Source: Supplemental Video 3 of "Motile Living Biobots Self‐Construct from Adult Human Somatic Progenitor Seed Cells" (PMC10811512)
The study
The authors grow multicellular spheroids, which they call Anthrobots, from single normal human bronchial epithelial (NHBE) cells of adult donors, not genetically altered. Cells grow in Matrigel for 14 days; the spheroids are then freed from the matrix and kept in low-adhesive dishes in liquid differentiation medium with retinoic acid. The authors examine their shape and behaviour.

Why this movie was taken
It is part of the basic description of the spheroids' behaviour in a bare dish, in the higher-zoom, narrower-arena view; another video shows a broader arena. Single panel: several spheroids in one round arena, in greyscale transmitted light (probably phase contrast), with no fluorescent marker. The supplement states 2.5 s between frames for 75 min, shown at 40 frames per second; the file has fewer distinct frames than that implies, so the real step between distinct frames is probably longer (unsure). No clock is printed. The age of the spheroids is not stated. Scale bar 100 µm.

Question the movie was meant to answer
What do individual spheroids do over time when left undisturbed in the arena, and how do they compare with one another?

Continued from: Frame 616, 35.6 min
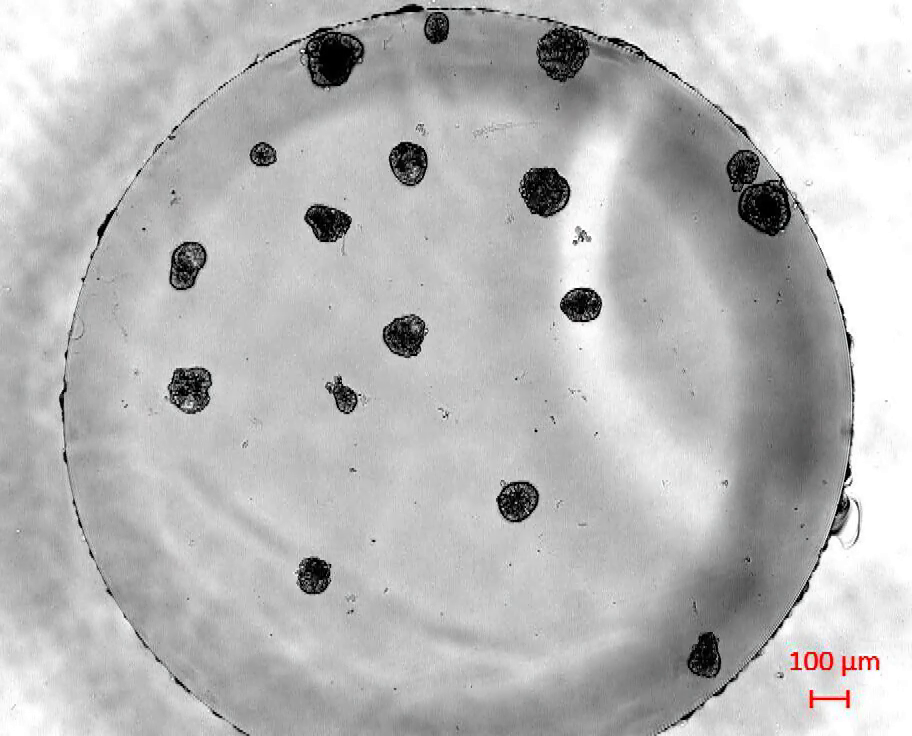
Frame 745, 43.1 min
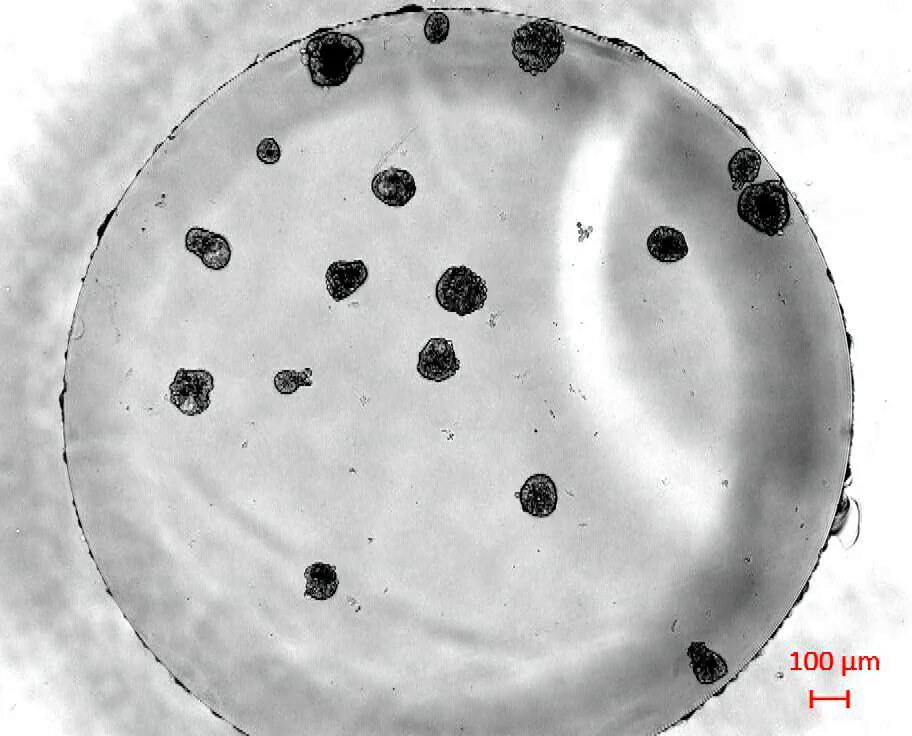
A swimmer can stop without touching anything. The dark spheroid swims about 250 µm in the first 2.5 min, at about 1.7 µm/s by the labels, then barely moves for some 5 min despite open medium around it. Weak sticking to the floor or reduced, cancelling ciliary thrust could explain this, so its propulsion is less constant than I suggested.

The large circler keeps looping, but its orbit shifts toward the arena's middle, probably because thrust and torque do not quite repeat each turn. A debris clump near the mid-sized looper is shifted about 400 µm in steps over 5 min, ending beside the circler, while the older clump stays put. Successive local flows or tugs could do this.

The bead-bearing, two-lobed and clump-bearing spheroids keep their own loops or tumbling. The large wall spheroid slides about 65 µm, then stops, so sustained swimming has not begun. The nubbed spheroid remains docked and the small oval stays stalled at the wall.

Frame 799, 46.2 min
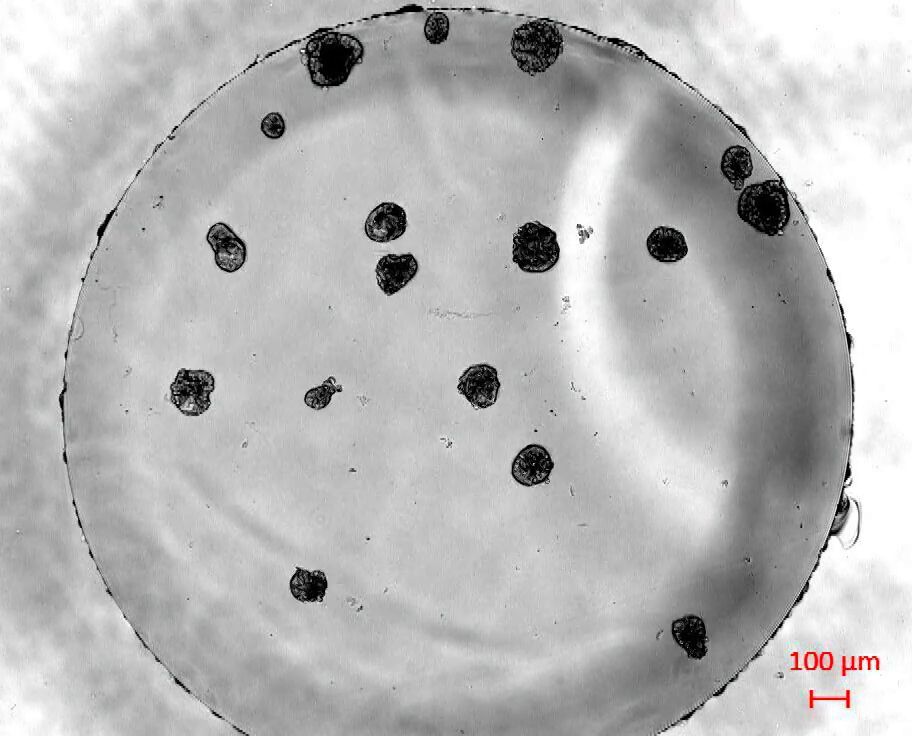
The swimmers keep cycling through their own loops. The lobed mid-arena one shows this well: it closes a small loop in a little over 2 min, close to its earlier 2.3 min, and the loop shifts only 30-40 µm between turns. Such repeatability fits a fixed, lopsided ciliary pattern. The large circler advances about a quarter loop every 10 s or so, one turn in about 0.7 min at close to 19 µm/s by the labels, so its pace has held for over 10 min.

Its stirring has limits. The long thread is swept from above the mid-sized looper to below it, then left behind; it shifts again after the circler passes close by.

The angular spheroid reverses along an arc at nearly 2 µm/s and ends near the mid-sized looper without evident contact. The clump-bearing one still tumbles.

The dark spheroid remains parked in open medium, about 8 min after it stopped, and the small oval stays stalled. The nubbed one shifts roughly 25 µm, its nub still toward its neighbour, again suggesting a pivot.

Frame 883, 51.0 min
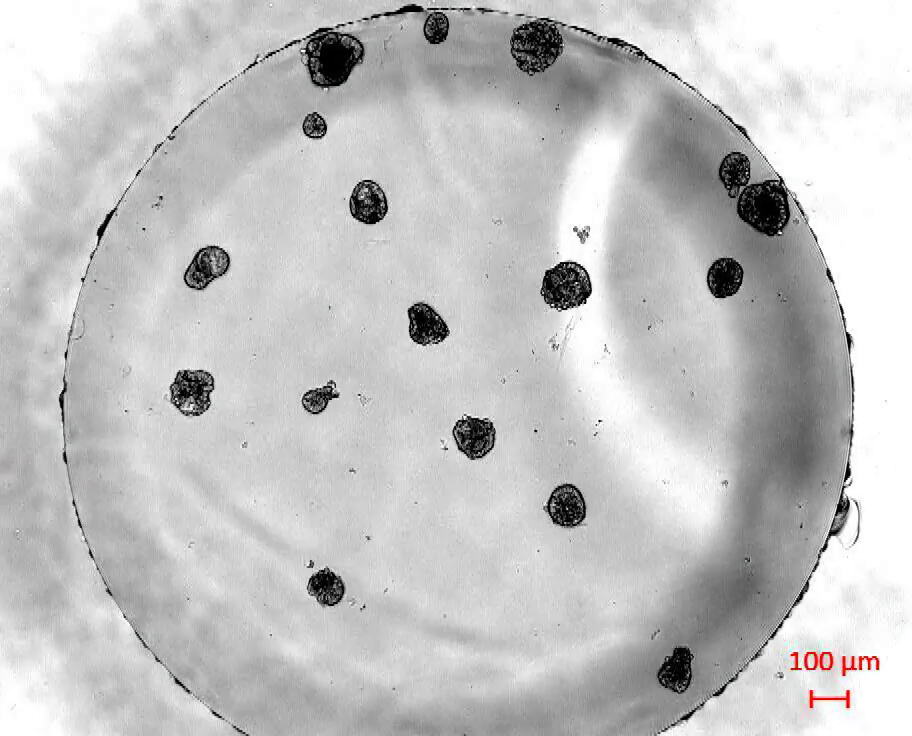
The dark spheroid is swimming again, so its long stop in open medium was reversible. From about 46.2 min it follows a smooth U-shaped arc of nearly 480 µm at about 1.7 µm/s by the labels, its speed before the pause. It sets off with no neighbour touching it, which fits release from weak sticking or a return to unbalanced ciliary thrust better than lasting loss of propulsion.

The large circler keeps looping about every 0.8 min, but its orbit moves across the arena and it now shoves others as it passes. At about 47.4 min it runs against the angular spheroid and moves it off the mid-sized looper, and within 20 s it meets the lobed mid-arena one and shifts it over 100 µm the same way, then leaves. Both resume their earlier slow motion, the lobed one on a loop centred roughly 100 µm away, so the shove displaced them without changing how they swim.

The long thread jumps over 200 µm as the circler arrives, stays put when it leaves, then swings on its return. The nubbed one remains docked.

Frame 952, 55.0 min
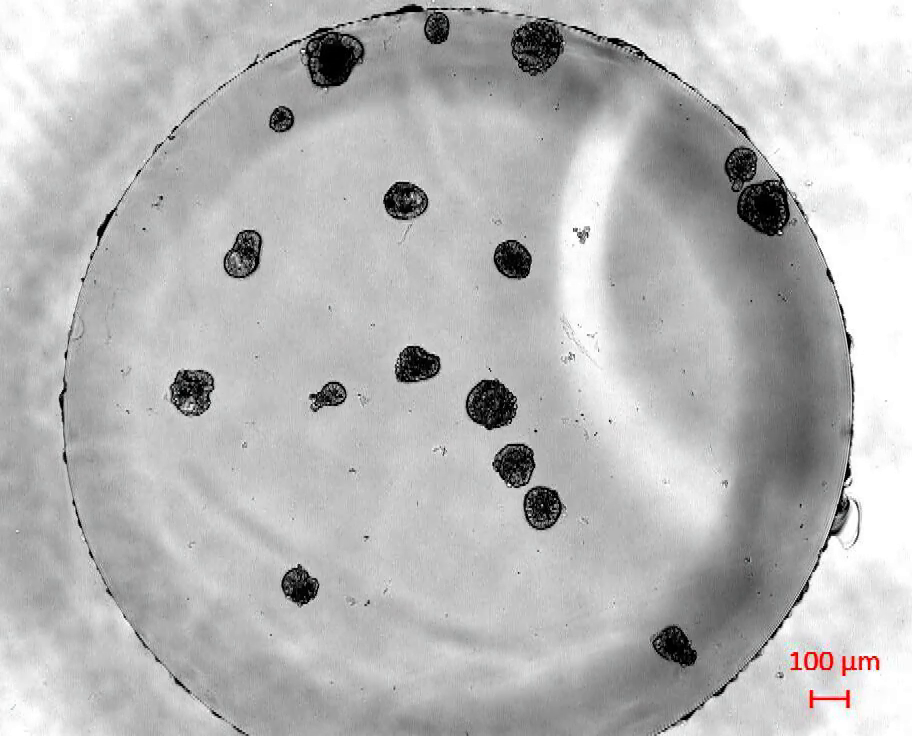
The dark spheroid is repeatedly hurried along by the large circler. It swims at 1.5-2 µm/s by the labels until about 53.7 min, when the circler runs against it and moves it roughly 100 µm in about 10 s; another pass near 54.6 min shifts it about 130 µm more. These fastest steps lie almost exactly along the circler's sweep, and between them the dark one falls back to its own pace, so contact or close ciliary flow is the likely cause rather than a change in its own thrust. In all it covers about 600 µm.

The circler keeps turning at about one loop per 0.75 min while its orbit moves toward the arena's middle. It ends in a near-touching row with the lobed mid-arena spheroid and the bead-bearing looper, both of which had kept their own loops.

The mid-sized looper carries a thread around itself. The old debris clump stays fixed even as the dark spheroid brushes past, so it is probably stuck to the floor. The nubbed spheroid only pivots, still docked.

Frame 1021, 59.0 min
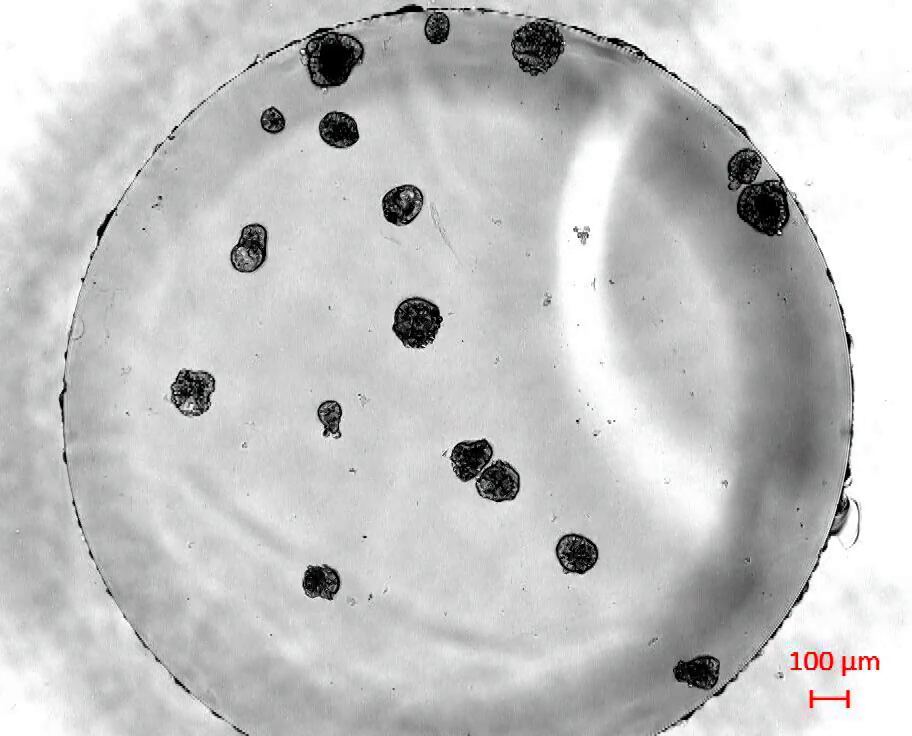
The large circler moves whole spheroids as well as debris. At about 55.6 min it nudges the dark spheroid some 80 µm, then runs against the angular one and carries it, the two bodies touching, for about 400 µm in some 40 s. That is near 10 µm/s by the labels, against the angular one's own 2 µm/s or so, and it follows the circler's curve, so a burst of its own thrust is unlikely. Pushing, brief sticking or ciliary flow between them could do it. The ride ends when the angular spheroid is driven up to the lobed mid-arena one, which is shifted over 100 µm; the circler then turns away alone.

The angular and lobed spheroids remain close and come together by about 59 min. Whether they adhere or merely swim alongside is unclear.

The dark spheroid swims about 600 µm on to near the wall, averaging roughly 2.5 µm/s, mostly well away from the circler, so it still appears self-propelled. What is probably the long thread jumps about 400 µm inward, rests while the circler is away, then swings after it returns. The clump-bearing spheroid still tumbles and the nubbed one stays docked.

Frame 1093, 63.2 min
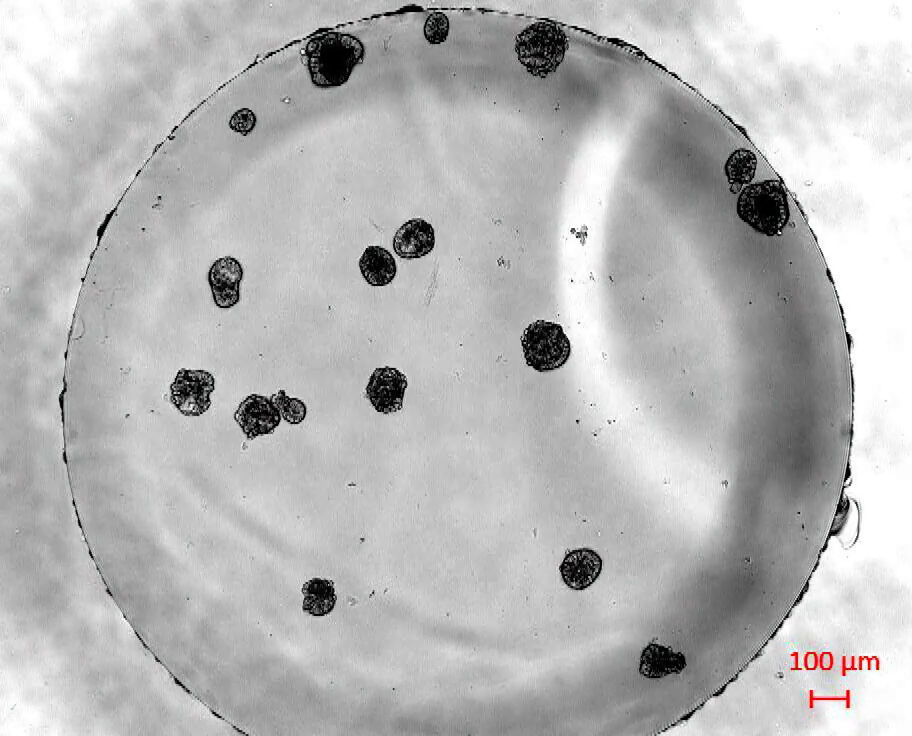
Two swimmers can travel as a temporary pair. The angular and lobed spheroids stay side by side for nearly 3 min, move about 270 µm at roughly 1.6 µm/s by the labels, and swing partly around each other. They part abruptly at about 62.4 min, with the clump-bearing spheroid beside them and the large circler having just passed: they fly apart at about 10 µm/s. One, probably the lobed, settles against the clump-bearing spheroid. The other stays mid-arena but now moves 60-90 µm every 10 s, several times faster than either did before, and looks rounder, so it may have rolled over and changed which cilia drive it.

The two-lobed spheroid returns to within about 20 µm of earlier positions, with its smaller lobe facing the same way, about every 0.9 min, again coupling turning to travel.

The dark spheroid makes a U-turn near the wall, speeds up from under 1 to 3.5 µm/s or more while the circler is far away, which speaks for its own propulsion, and arrives beside the mid-sized looper. The circler keeps looping. Debris moves about 150 µm mostly opposite to its advance, as fluid driven rearward by cilia might do. The nubbed spheroid stays docked.

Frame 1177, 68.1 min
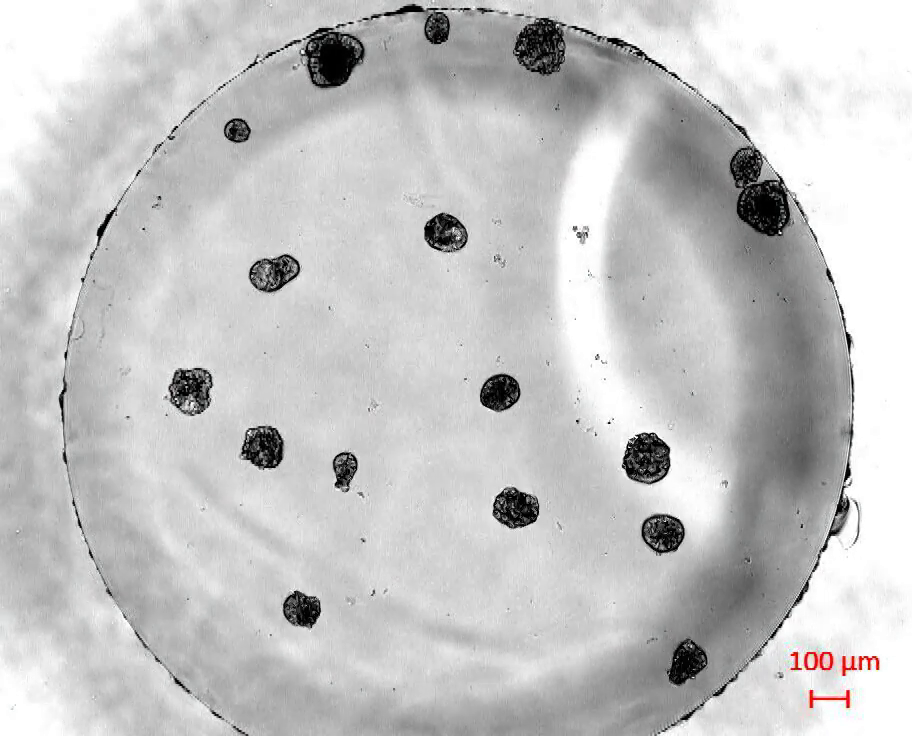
The large circler again carries a neighbour. Around 64.4-64.6 min it runs against the mid-arena partner of the former pair and the two move on together, and they touch again near 66.1 min; over this time the centre of that partner's motion shifts about 400 µm, following the circler's own move across the arena. A gap separates them afterwards. The partner has not gone back to its old slow pace: it now turns in tight loops of 80-90 µm, about one every 0.4 min or roughly 12 µm/s by the labels, so its gait has changed since the pair broke up. The bead-bearing looper nearest the circler's new patch also shifts, probably for the same reason.

The dark spheroid is briefly touched by the circler at about 64.2 min, then swims on a smooth arc at 1.5-2.5 µm/s, covering about 600 µm, as expected of steady self-propulsion.

The clump-bearing spheroid leaves its neighbour and then stays within about 50 µm, beside fixed debris. It still spins there, its clump pointing all round in turn about every 0.7 min, so it has lost its translation but not its torque. The nubbed spheroid stays docked.

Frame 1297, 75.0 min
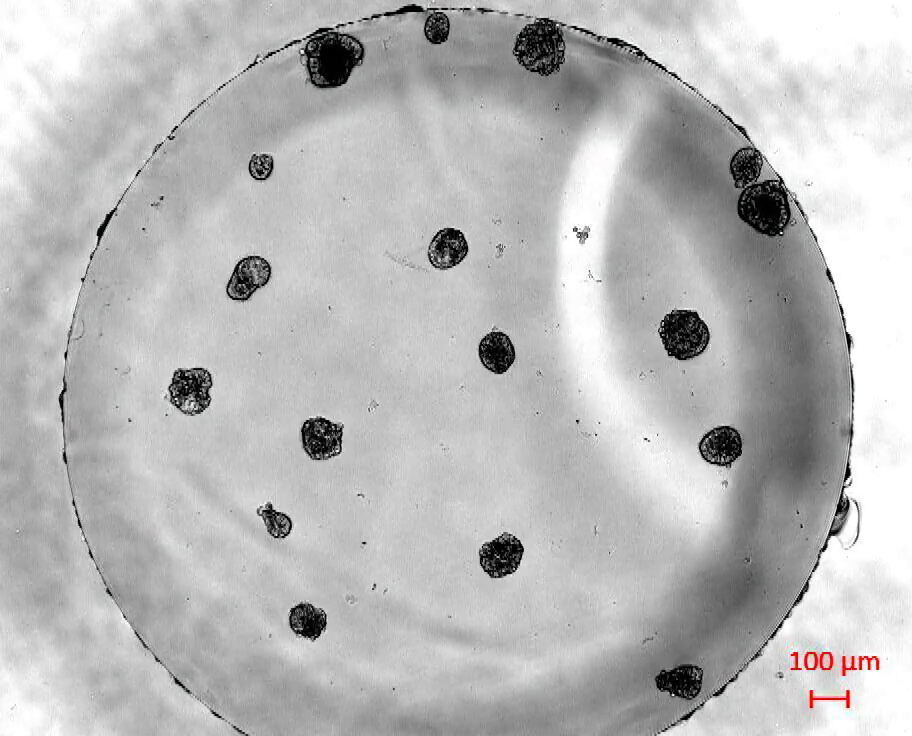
Gaits still change at the very end. The spheroid that has lain beside the clump-bearing one since the pair broke up, probably the lobed one, had been moving at about 1 µm/s. As its neighbour separates, at about 73.7 min, it takes off at nearly 12 µm/s by the labels and sweeps most of a loop some 220 µm across before the record ends. The circler is more than 700 µm away, so it is not being pushed. Freeing of cilia blocked by contact, release from the floor, or a roll onto another side could each explain this.

Its former partner keeps the fast habit it has had since they parted, tight loops of about 85 µm every 0.4 min with little drift. The dark spheroid closes a loop roughly 220 µm across in just under 6 min, at about 1.6-2.3 µm/s, its usual speed but more tightly curved than its long arcs, though about as tight as the turn it made after its pause. Its torque or body orientation therefore seems to vary more than its thrust.

The bead-bearing looper shifts nearly 200 µm between 70 and 72 min as the circler's orbit moves the same way and touches it, then stays.

The nubbed spheroid stays docked, the small oval stalled and the large wall spheroids still, so loopers, arcing swimmers, a tumbler and non-movers coexist to the end.

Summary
Anthrobots are small airway epithelia. Beating cilia, unresolved here, probably propel each body, and uneven coverage could add the torque that bends its path. A close-up film from the same study shows cilia beating along only parts of a rim, and in other work airway spheroids built with immotile cilia barely move [PMC12467051]. By 0.2 min some of the seventeen were moving in different directions while others stayed. The nubbed spheroid swam loops about 370 µm across, then stalled nub-first against the dark-cored one at 11.5 min and stayed to the end. The large circler looped every 0.7-1.1 min at about 14-20 µm/s, its orbit wandering, and carried others it touched. Tighter loopers took from under 0.5 min to about 2 min per turn, and the clump-bearing spheroid spun throughout. The dark spheroid swam arcs at roughly 2 µm/s and parked from 38 to 46 min. The four-lobed one stopped in open medium by 22 min and stayed stopped; the small oval stopped at the wall after 35 min. Two spheroids paired until about 62.4 min. Of two large spheroids at the wall, one shifted about 220 µm before 13 min; the other moved only about 100 µm, mostly at 35-37 min. All seventeen remain at 75 min, with none fused.

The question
Undisturbed spheroids differ in style: tight loopers, a fast circler, an arcing swimmer, a tumbler and near-stationary bodies. Individuals often keep their style for tens of minutes, but several switch: one small round body sped up its turning about threefold to fourfold from 13 min, the oval ran straight and then looped in the opposite sense around 22-26 min, and both former partners became fast, one from 62.5 min and one in the last minute. The movie answers clearly that behaviours differ, best seen at 0.0-0.2, 11.5, 22-26, 46.2, 55.7-56.4 and 73.8-75.0 min. It answers only partly how they compare: the exact frame step is uncertain, so speeds are approximate, and contact alters some paths. Why they differ is unanswered, because cilia are not visible and neither age nor ciliary coverage is given.

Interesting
1. The large circler transports other spheroids. Neighbours moved 100-400 µm along its sweep while touching it, near 12.3, 34.2, 47.5, 53.7 and 56 min, then dropped back to their own speed. Away from it, the dark spheroid's steps show no such alignment. Transport on contact is high confidence; whether pushing, brief sticking or ciliary flow does it is not known. Tracer beads and faster imaging, with the circler removed as control, would test this.

2. Gait can change abruptly. The late take-off at about 73.7 min, from about 1 to nearly 12 µm/s, began as a neighbour separated and far from the circler. The change is clear; freeing of cilia, release from the floor or rolling over are guesses. Labelled cilia and two-angle imaging would show whether the body rolls.

3. Stops may be reversible or lasting. The dark spheroid parked for about 8 min and resumed its earlier speed, the four-lobed one did not restart, and the nubbed one stayed docked for over 60 min, pivoting slightly. Floor or junction adhesion, or cancelled thrust, could each do this. Coated and uncoated dishes, junction staining and reversible arrest of ciliary beating would separate these.

